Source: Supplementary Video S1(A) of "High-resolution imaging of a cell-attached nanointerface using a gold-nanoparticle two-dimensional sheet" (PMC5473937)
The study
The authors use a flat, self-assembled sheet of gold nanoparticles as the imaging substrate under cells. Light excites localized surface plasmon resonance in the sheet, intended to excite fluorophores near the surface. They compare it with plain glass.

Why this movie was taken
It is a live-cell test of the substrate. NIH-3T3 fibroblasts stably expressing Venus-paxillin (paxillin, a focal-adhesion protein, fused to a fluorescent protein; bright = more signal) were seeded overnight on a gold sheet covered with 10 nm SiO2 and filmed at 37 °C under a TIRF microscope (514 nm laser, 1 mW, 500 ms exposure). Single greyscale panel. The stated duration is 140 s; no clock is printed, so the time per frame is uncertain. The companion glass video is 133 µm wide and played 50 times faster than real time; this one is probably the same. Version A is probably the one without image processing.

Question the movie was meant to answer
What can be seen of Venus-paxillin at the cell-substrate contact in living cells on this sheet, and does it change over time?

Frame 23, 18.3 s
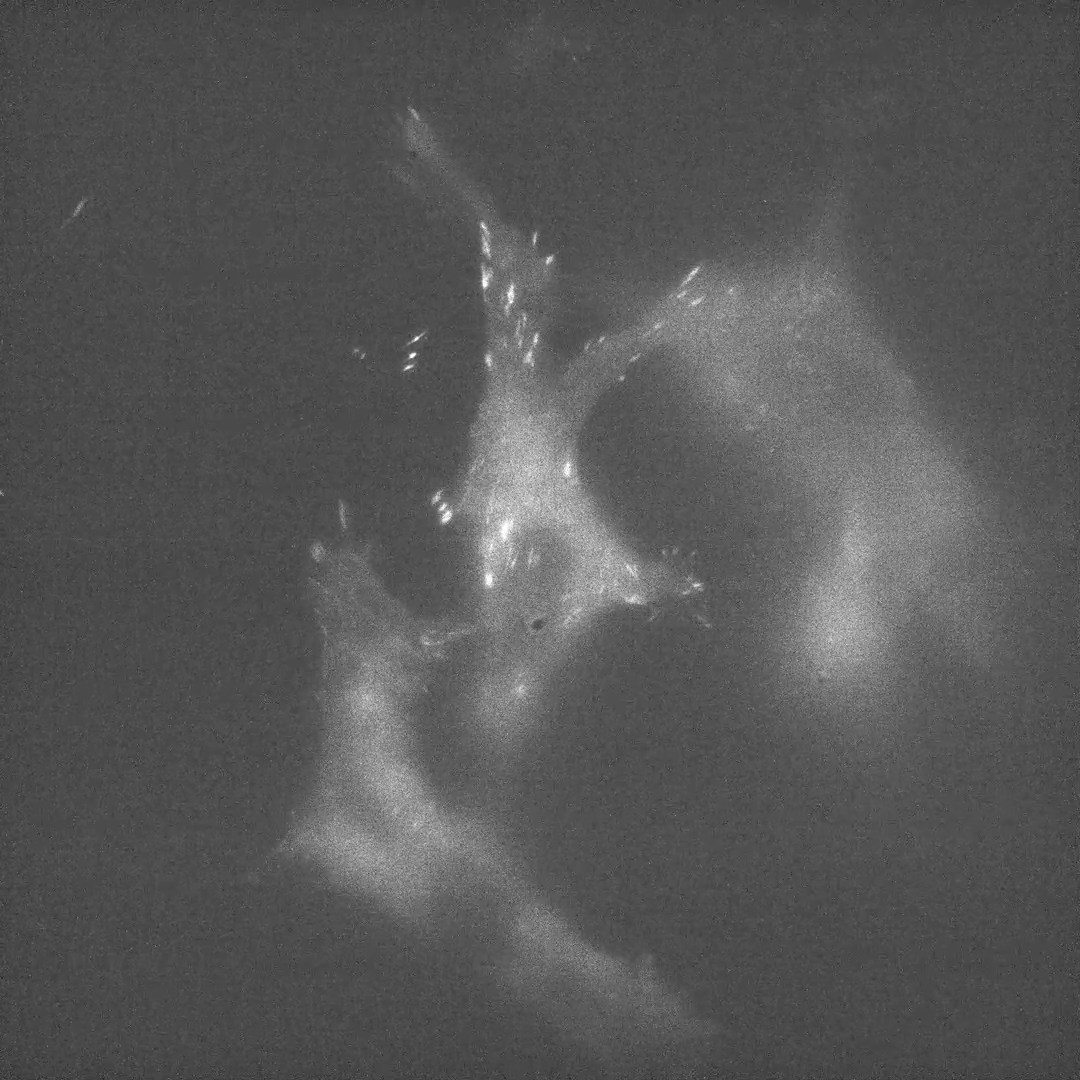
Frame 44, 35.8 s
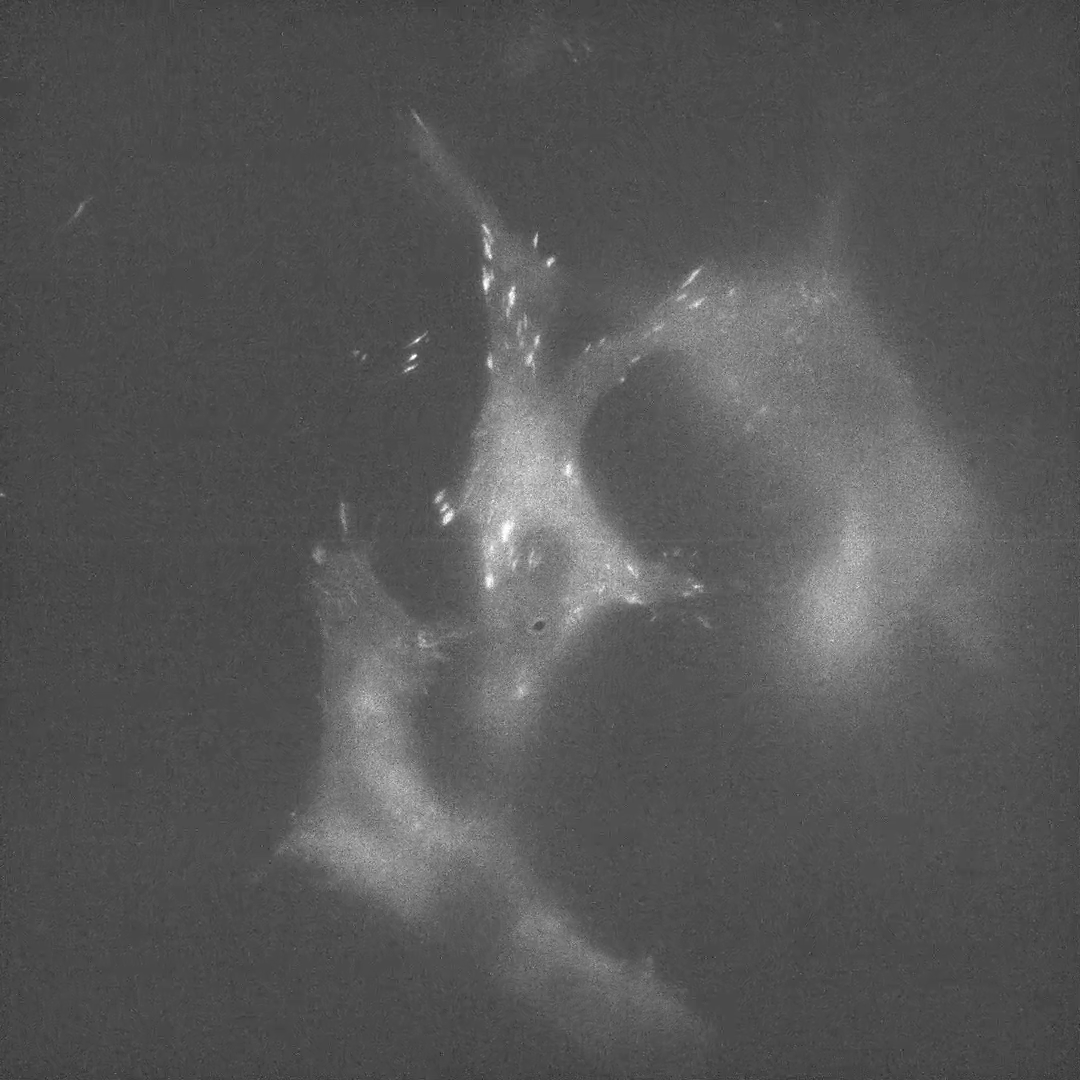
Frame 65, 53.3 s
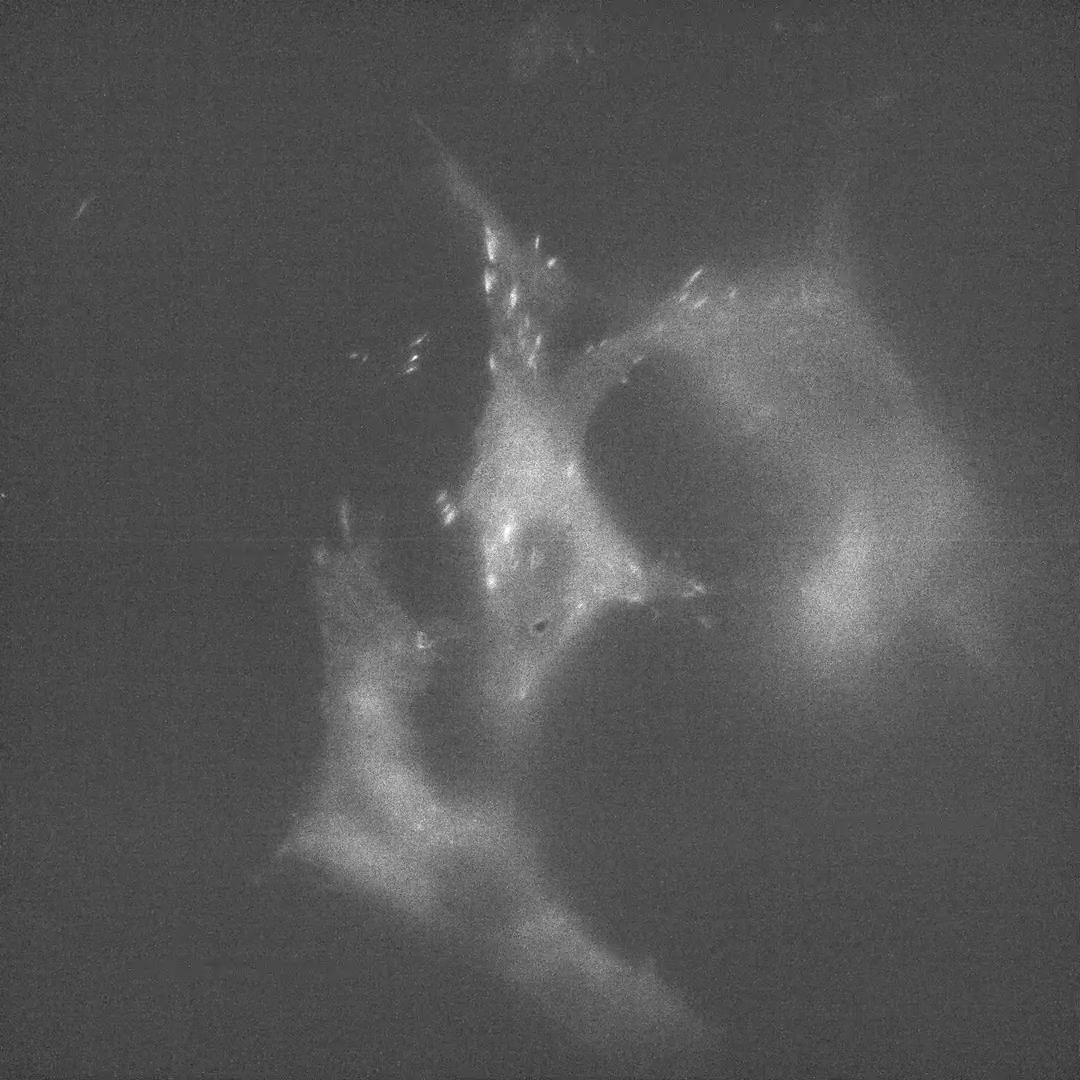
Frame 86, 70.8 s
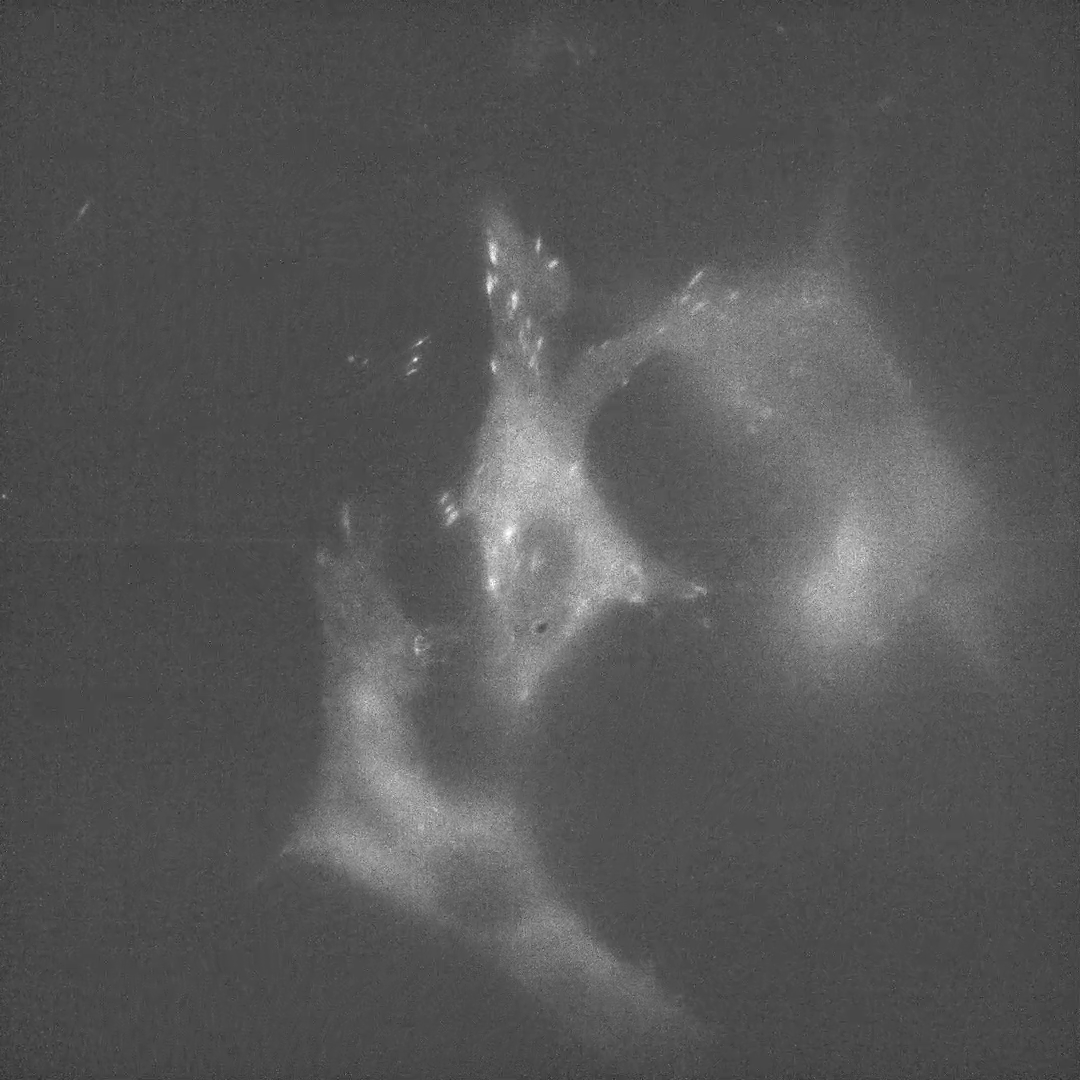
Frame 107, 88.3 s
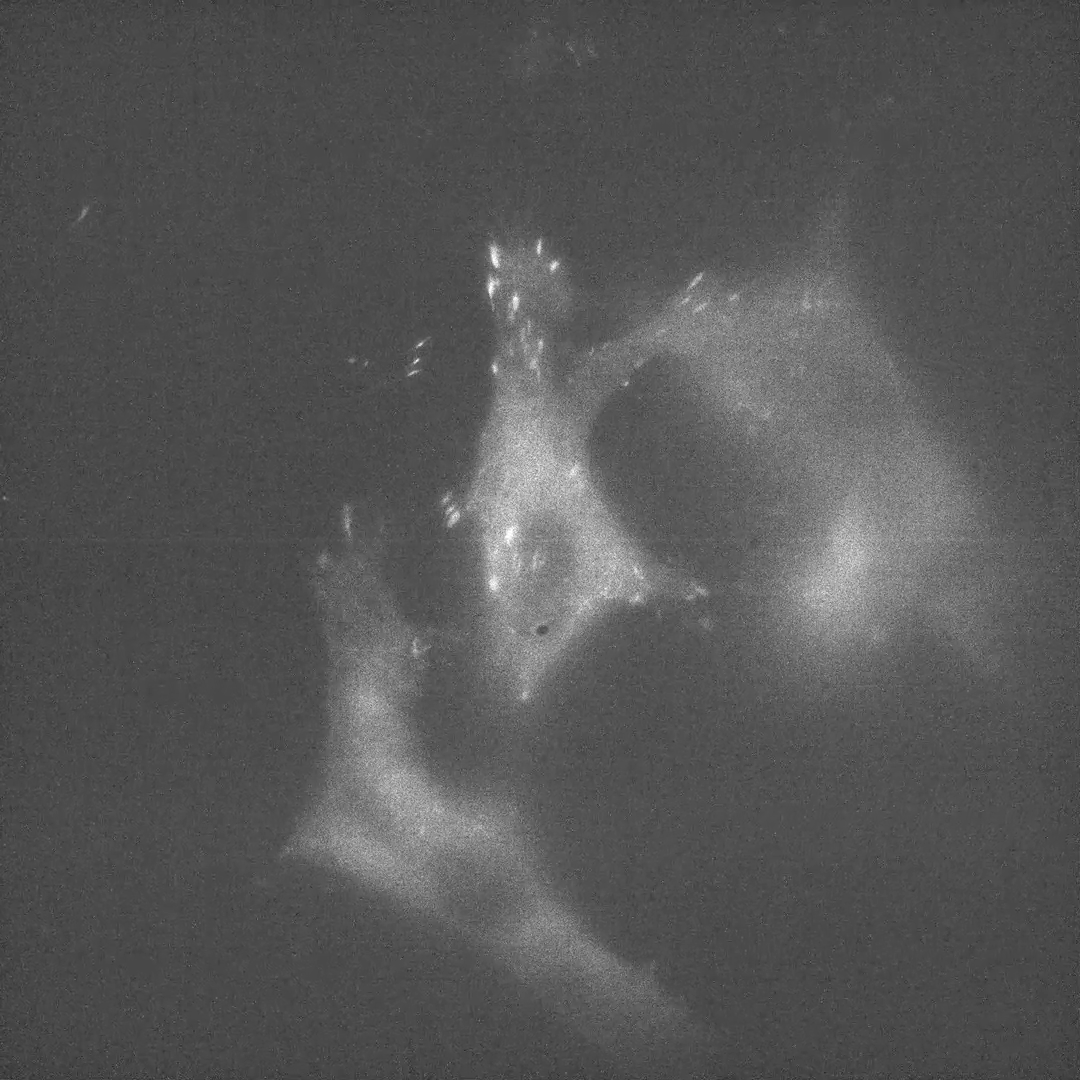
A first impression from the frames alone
Several margins of the central cell withdraw in overlapping windows, with no clear protrusion elsewhere. Seen: the upper arm shortens, the upper contacts of the right fan vanish and the lower lobe tapers to a point, mostly between about 36 and 88 s. The strand from the lower-left cell is lost over the same early period. No clear advancing, adhesion-forming edge appears meanwhile. Established: rises in RhoA/ROCK contractility can retract many margins together, and intense light or heat can provoke contraction. Inference: one cell-wide contraction pulse, perhaps a response to illumination on a light-absorbing gold sheet, would link events the notes treat as separate local failures. Ordinary coincident retractions remain possible, and so does a shared focus change that dims thin margins.

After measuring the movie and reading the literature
Separate tail withdrawals, not a whole-cell squeeze
In one fibroblast on a gold sheet, a long arm and a lower lobe pull in within about a minute, but other contacts stay put and one side moves outward, and a focus dip exaggerates the adhesion loss, so a whole-cell contraction is not shown.

This is one cell in one recording, with no force, RhoA, temperature, dark or dose data, so no cause could be tested. The first reader saw several of its margins withdraw together, without protrusion, and suggested a contraction pulse, perhaps caused by light on gold. Two of the three claimed margins do withdraw. The common cause is not supported.

Two confounds came first. The field drifts by about 0.9 by 1.2 um. Adhesion sharpness falls in all eight boxes tested from about frame 50, is worst at 65-90, and mostly recovers. This makes adhesion loss look synchronous. The supplement itself warns that tiny height changes affect how adhesions appear.

After drift correction the upper arm, 18 um long, shortens slowly at 3 um/min, then at 25-34 um/min, and does not return. The blurred lower lobe withdraws 6-8 um, mostly at frames 35-110. Two of three upper fan contacts are lost for good, and the neighbour's strand fades earlier.

The rest fails. The fan tip stays in place; its tip and larger lower adhesions dim and return. The lower 'point' is an adhesion that moves only with drift. The right edge moves outward on four of five lines by frame 111, while the left edge is inward on three of three by the end. Onsets are scattered over three cells.

Some results count against this reading. Arm and lobe overlap at frames 50-85. Unselected rays around the cell gave 8 inward, 6 outward and 8 quiet at the better threshold, and 11 inward to 2 outward at the worse one. No new adhesion was shown on the outward-moving side; the one measured was in the neighbour.

The best account, about 70%, is ordinary fibroblast movement: an arm lets go and is pulled in, a loose lobe follows its own course, and the body shifts. The arm-tip adhesion starts to fade before the fast phase, but tip creep and defocus prevent proof that release came first. Abrupt, apparently passive tail retraction after adhesion release is already described in fibroblasts.

A contraction pulse in this cell remains possible, about 15%. A light or heat trigger has less support: multi-margin withdrawal appears in none of three other independent movies, two of them on gold, though these are short or lose focus. In one study, light made fibroblasts relax, not contract. The paper mentions pseudopodium and cell shape in the caption but, in what was read, measures neither. None of its five figures shows this movie.

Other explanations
Contraction pulse within the central cell: about 15%. For: arm-lobe overlap; inward rays 8 to 6, or 11 to 2 at the less reliable threshold; left adhesion slides in about 12 px beyond drift. Against: fan and lower tips fixed; right side outward; lobe starts before the arm's fast phase. Contraction could push out an unattached side.
Light- or heat-induced contraction on gold: about 5%. For: gold absorbs light; a lag is possible. Against: 0 of 2 other gold movies show it; a margin also withdraws on glass; a new adhesion forms under illumination. In PMC4686977 lit fibroblasts relaxed and changed shape only after 15-30 min, under different light.
Lobe and blob changes are vertical movement of raised cell parts: about 7%; height cannot be measured.
Focus alone: about 3%. Explains returning adhesions, not the arm, lobe or U2/U3.
Stage drift alone: rejected, about 1.5 um against 6-18 um.

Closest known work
Nearest: PMC10881163 (opened): describes fibroblast tail retraction as rather abrupt and often apparently passive, after release of adhesions. Same: slow-then-fast loss of a narrow arm. Differs: a keratinocyte study with Rho GTPase sensors. Left as new: nothing of principle, only one more example on a gold sheet.
PMC4766498 (opened): imposed pulses drive fibroblast edge protrusion and retraction, with RhoA/Rac1/Cdc42 sensors. Differs: imposed trigger, activity measured.
PMC4686977 (opened): light relaxes fibroblast forces; opposite sign.
PMC5731743 (opened): same group, silver sheet; gold-sheet cells said to look like those on glass; the Venus-paxillin NIH-3T3 cells were fixed.
PMC8942371 (abstract only): high RhoA-GTP precedes retractions.

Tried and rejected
Whole-frame registration locked on fixed pattern; replaced by adhesion motion. A dim far-left spot wandered and was dropped. Threshold traces failed for fan, strand, 'arm full' and several glass lines. Radial rays depend on threshold and run into neighbouring cells, so the right edge was re-measured without a threshold. Aperture sums were noisy for faint spots. Movie timing could not be read from decoded frames. Glass is not a clean control: adhesion sharpness falls 32.7 to 6.8 while debris stays sharp.

